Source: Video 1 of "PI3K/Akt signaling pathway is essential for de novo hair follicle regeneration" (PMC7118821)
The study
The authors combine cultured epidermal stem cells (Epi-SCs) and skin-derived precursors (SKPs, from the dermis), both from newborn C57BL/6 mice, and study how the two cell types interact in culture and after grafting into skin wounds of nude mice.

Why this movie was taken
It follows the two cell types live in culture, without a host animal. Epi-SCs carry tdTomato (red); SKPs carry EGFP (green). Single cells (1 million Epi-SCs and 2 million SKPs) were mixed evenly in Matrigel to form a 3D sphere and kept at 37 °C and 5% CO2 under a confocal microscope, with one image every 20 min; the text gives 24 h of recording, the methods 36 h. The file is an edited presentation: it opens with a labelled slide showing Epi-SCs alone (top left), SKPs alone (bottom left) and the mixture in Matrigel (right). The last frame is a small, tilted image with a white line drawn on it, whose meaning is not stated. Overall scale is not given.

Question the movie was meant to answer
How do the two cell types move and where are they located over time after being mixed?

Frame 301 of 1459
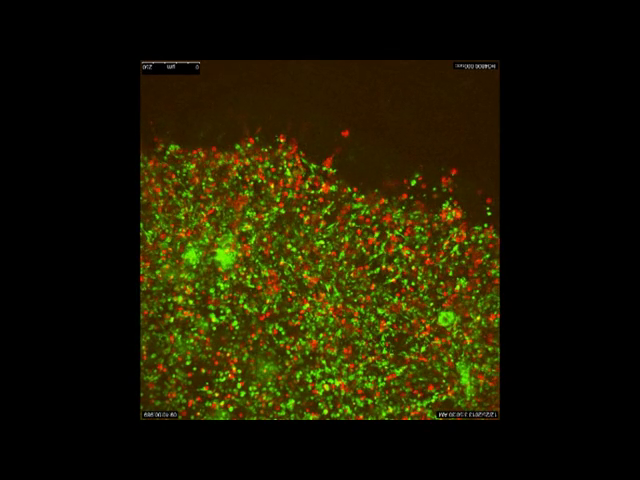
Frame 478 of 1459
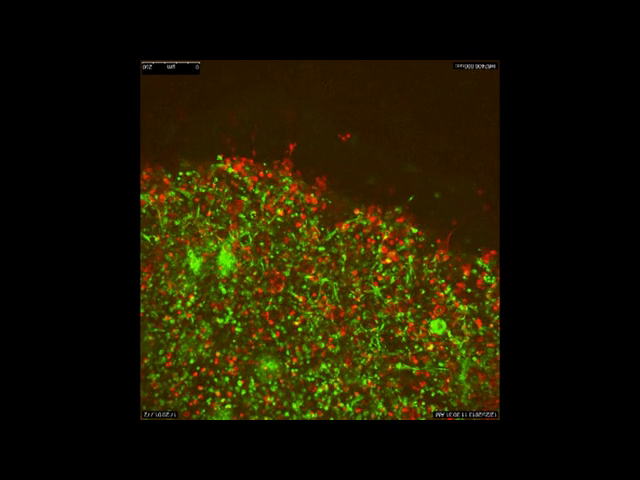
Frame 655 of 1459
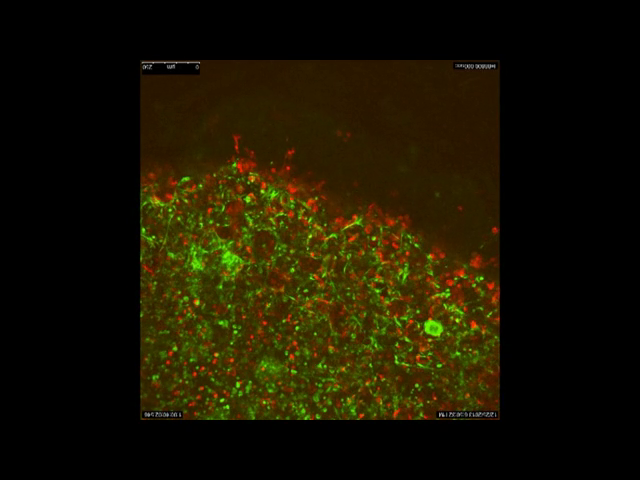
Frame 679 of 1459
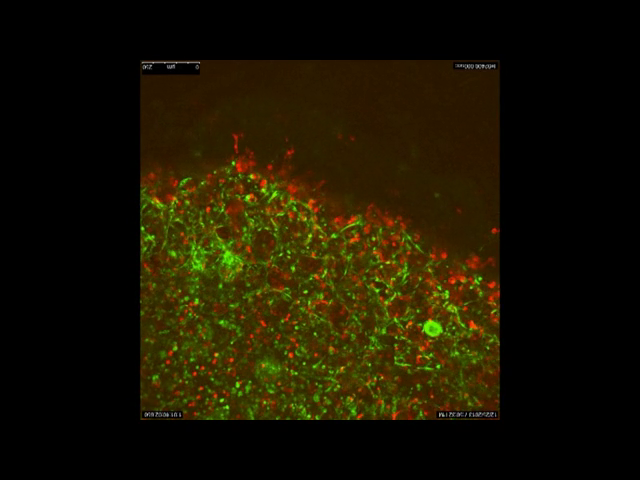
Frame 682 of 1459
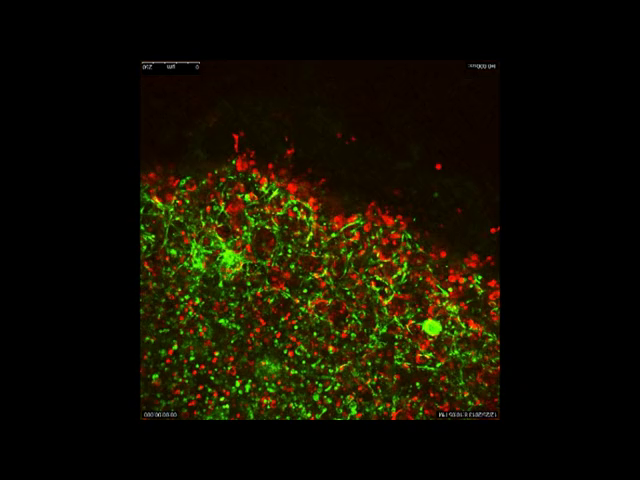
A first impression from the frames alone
A stranded Epi-SC holds its place while the cell mass withdraws, suggesting anchored material outside the rim. Seen: after the small early shift measured in the notes (about 45 µm), this Epi-SC stays at almost the same position from about frame 283 to 605, only fading, while the cell-rich rim retreats further. A loose cell in medium would be expected to drift. Inference: it is held by residual Matrigel or by the dish, so the retreating edge may be the edge of the cell population rather than of the gel. The 'contraction' would then be partly cell compaction or withdrawal through or from the matrix. Position outside would reflect failure to withdraw, not outward migration. This changes how the Epi-SC-rich rim should be explained.

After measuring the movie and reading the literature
A few skin cells lag behind a retreating edge
As the edge of a mixed ball of skin cells draws back by about a quarter of a millimetre, one small clump of epidermal cells stays near the old edge for about 13 hours and later moves outward, but most loose epidermal cells followed outside the edge move inward, so a fixed material holding them there is not established.

The deciding test cannot be run: nothing in this movie marks the gel, and there is no z-stack. Whether material outside the rim anchors cells is therefore untested. One count also goes against a general form of the idea. Of nine red objects outside the rim that could be followed for at least four hours from frame 286, six moved inward by 47-181 um and only three lagged; among distinct green objects two of five lagged (automatic tracks, not all checked by eye).

What remains is a real but narrow observation. The named Epi-SC object starts at the rim, moves in with it for several hours, then stops following. Between frames 280 and 598 it shifts about 18 um while the rim on its ray moves 190 um by one measure; a second measure gives 7 against 90 um. A sharp green cell outside also stays put, so the stage did not drift. The object is a clump of two to four round bodies, not one cell. Median rim retreat is about 254 um by 25.7 h when the threshold follows brightness; my earlier 418 um was inflated by fading.

A faint green band lies between the retreating rim and roughly its first position: 28-30 grey levels against 22-23. In the second acquisition it holds blurred green objects that move, 38 of them tracked for four hours or more. I infer SKPs in another plane, perhaps on the dish. At 2.3 h the band could also be glow from the mass.

The clump is not permanently held. After frame 778 it travels about 160 um outward in about eight hours. It is not alone: 6 of 20 red and 4 of 8 green outside tracks moved outward by over 40 um, with possible duplicates. 'Failure to withdraw' describes this clump in the first day and is wrong for it afterwards. It is untested for the red rim.

Outer patches move in 130-250 um, fading to about zero 1 mm deeper. Cell traction and shrinkage of the whole gel both fit; inward-moving outside cells favour the latter somewhat, the lagging ones the former. Dome flattening may add to it.

The paper's text describes outward migration and, where read, no withdrawal. All four figures were viewed; only Fig. 2 images this experiment, and Fig. 2e shows green cells beyond the rim without comment. The nearest paper opened, PMC10240816, already shows contractile dermal cells in skin organoids. What is left as new is a few lagging objects and one later outward move, from one movie without a control.

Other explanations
(a) Whole-gel contraction, with the few laggards detached and lying on the glass: about 35%. For: most outside red objects move inward; graded interior displacement; band cells are blurred and crawl. Against: the clump is sharp in the plane of the mass, though section thickness is unknown.
(b) Dome flattening or focus drift shrinking the section at a fixed plane: about 20% as a contributor. For: blurred band wider than the section from the start; fading. Against: patches are followed moving inward in-plane.
(c) Dying, passively trapped clump in the first day: about 15%. For: fading, rounding, splitting. Against: re-brightening and later movement.
(d) Compression ghost or fixed artefact: under 5%. The clump changes shape and travels; the band survives a new acquisition.
(e) Stage drift: under 3%. A sharp outside cell and the band edge do not follow the rim.
(f) Free-floating clump: under 5%. Held position for 13 h.
Rivals overlap, so these do not sum to 100%.

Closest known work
Nearest opened: PMC10240816 (opened at passages): live imaging of mouse skin organoids, dermal-cell contraction and movement around epidermal aggregates. Same cell classes and contractile idea; no retreating drop edge or lagging clumps in the passages read. What is left as new: only that a minority of marginal objects lag behind a compacting Epi-SC/SKP mass and that one clump later moves outward.
PMC7118821 (opened): same experiment; reports outward Epi-SC migration; Fig. 2e shows green cells outside.
PMC8896258 (opened at passages): hiPSC-MSC collagen tissues whose edges remodel inward; one cell type, posts.
PMC10038375 (opened at passages): epithelial-mesenchymal aggregates in dilute, deliberately ungelled Matrigel; no stranded cells in passages read.
PMC9718784 (opened, word search found no match).
Abstract only: PMC2764386 (collagen contraction with confocal reflection of the matrix, the deciding method); PMC9617469 (two-step self-condensation).

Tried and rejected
Fixed-threshold rim retreat of 418 um: replaced by 254 um from a brightness-adapted rim. General claim that outside objects stay while the rim withdraws: rejected by the count, 6 of 9 red moved inward. Halo texture correlation as a test of fixed gel: rejected, the empty control correlated as well (0.58-0.69). First automatic counts of spots beyond the rim: contaminated by rim cells and truncated. Red halo display saturated. Literature searches for cells left in residual Matrigel: no direct match, which is not proof of absence. Not run because impossible here: bead, matrix-label, reflection or z-stack tests.

